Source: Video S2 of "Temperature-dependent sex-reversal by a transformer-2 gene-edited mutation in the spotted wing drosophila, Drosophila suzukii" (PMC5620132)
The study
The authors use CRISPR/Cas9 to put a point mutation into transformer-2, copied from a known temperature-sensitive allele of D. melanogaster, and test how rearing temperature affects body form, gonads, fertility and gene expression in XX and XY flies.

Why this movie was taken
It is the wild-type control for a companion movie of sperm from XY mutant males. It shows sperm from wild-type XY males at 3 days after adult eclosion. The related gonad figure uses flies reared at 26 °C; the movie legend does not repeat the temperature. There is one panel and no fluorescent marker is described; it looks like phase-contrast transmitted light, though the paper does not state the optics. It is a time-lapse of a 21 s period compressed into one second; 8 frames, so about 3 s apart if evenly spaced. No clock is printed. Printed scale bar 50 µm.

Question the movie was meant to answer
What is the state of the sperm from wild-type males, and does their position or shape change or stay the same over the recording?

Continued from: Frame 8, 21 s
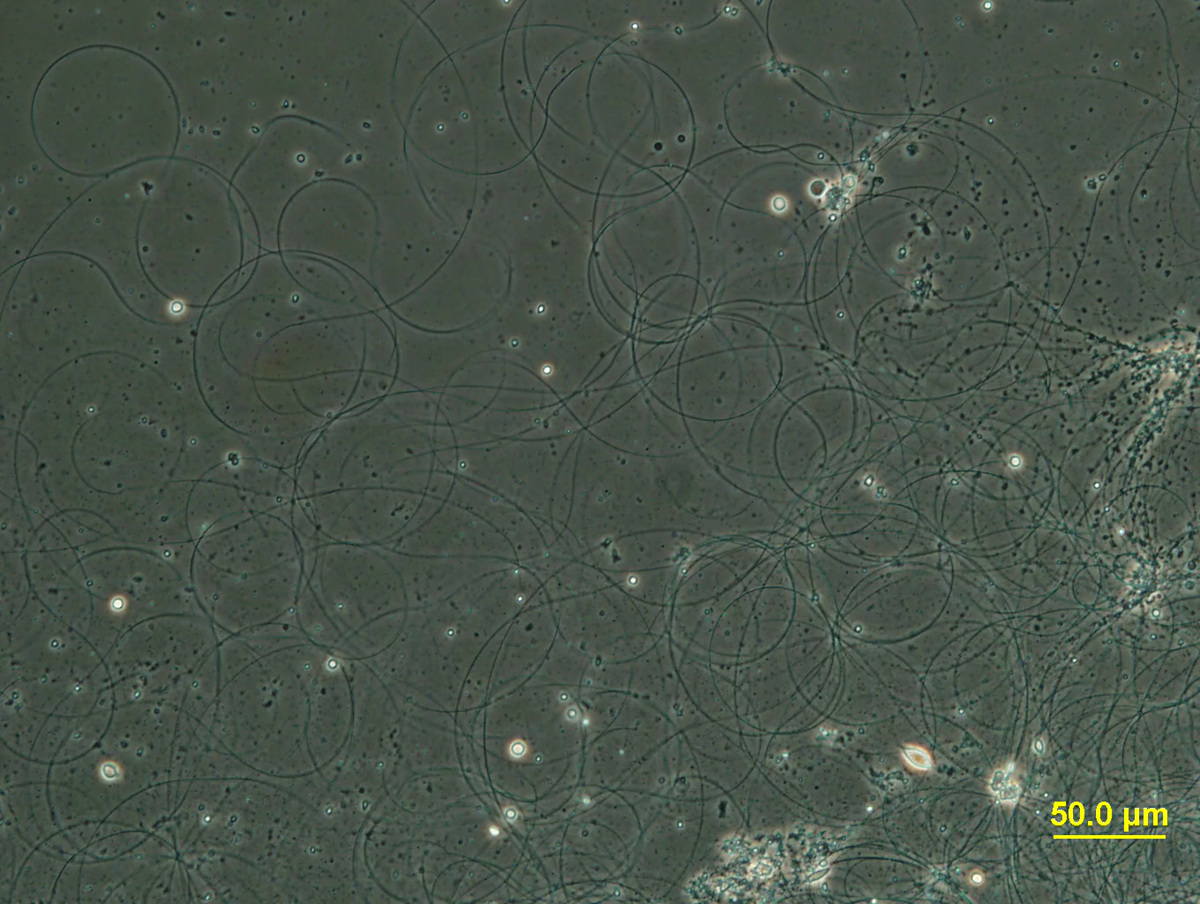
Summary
Wild-type *D. suzukii* sperm are mostly flagellum. In *Drosophila*, dynein slides the axoneme's microtubules using ATP and so bends the tail. At 0 s, many tails lie as separate smooth curves, consistent with successful elongation and individualization. By 3 s many have new paths, and motility continues to 21 s.

Near the left edge, a wide arc gives way to an S-shape (3–6 s), then a figure-eight (9–15 s), and by 21 s the upper loop is nearly circular. Neighbouring tails align on a shared arc by 12 s and leave it by 15 s. Another bundle forms at 18 s and frays by 21 s, so these contacts look temporary. The crowded coil keeps a ring shape, yet the ring shifts by roughly 25–35 µm past stationary bodies.

Movement is uneven. The broad upper arch deforms by less than about 10 µm and is still recognisable at 21 s, although other tails by then loop across it. A hooked tail beside the figure-eight and the beaded strands at the right-hand clump change little. Clumps stay in place, while several free bodies drift.

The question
The movie clearly answers the question for the population. Wild-type sperm are abundant, long, smoothly curved and motile, and both their position and shape change throughout. Comparing 0, 6, 12 and 21 s near the left edge shows this best; 12 and 15 s show a whole group rearranging within 3 s. Slow drift of fluid cannot by itself close and reshape loops while adjacent tails hold theirs, so active bending is the best explanation. The companion movie of mutant sperm supports this: its sperm masses and protruding tails keep their outlines for 21 s even though loose bodies drift in the fluid beside them.

It answers only partly for individual cells. Overlap and 3 s sampling prevent tracking most sperm, counting the motile fraction or measuring beat frequency. Motility here does not demonstrate fertility: in *D. melanogaster*, amo mutant sperm are motile but fail to reach the female's storage organs (PMC3098850).

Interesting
Free tails repeatedly form near-circular loops, many about 50–70 µm across (0, 12, 21 s). This could reflect an intrinsic curvature of the flagellum, or confinement near glass. Loop recurrence is clear; the cause is uncertain. Compare chamber depths and ATP-depleted sperm, imaging at 100 frames per second or faster.

Beaded strands at the right-hand clump stay almost still while nearby sperm swim. They could be anchored sperm carrying debris, incompletely individualized cysts, or tissue. Their stillness is clear, their identity a guess. Stain DNA and axonemal tubulin, and examine them by electron microscopy.

Several free round bodies drift toward the left edge, by about 15–50 µm over the movie, while others stay fixed and one moves about 25 µm the opposite way between 9 and 15 s. Slow flow past bodies stuck to glass may carry the shared drift, with sperm adding local motion. In the companion movie, bodies also drift beside still sperm, one by about 24 µm in 3 s and another by about 13 µm over 21 s, so body movement alone does not report swimming. I am fairly sure of the drift, not of how much the sperm contribute. Track inert beads with motile and immobilized sperm in the same chamber.

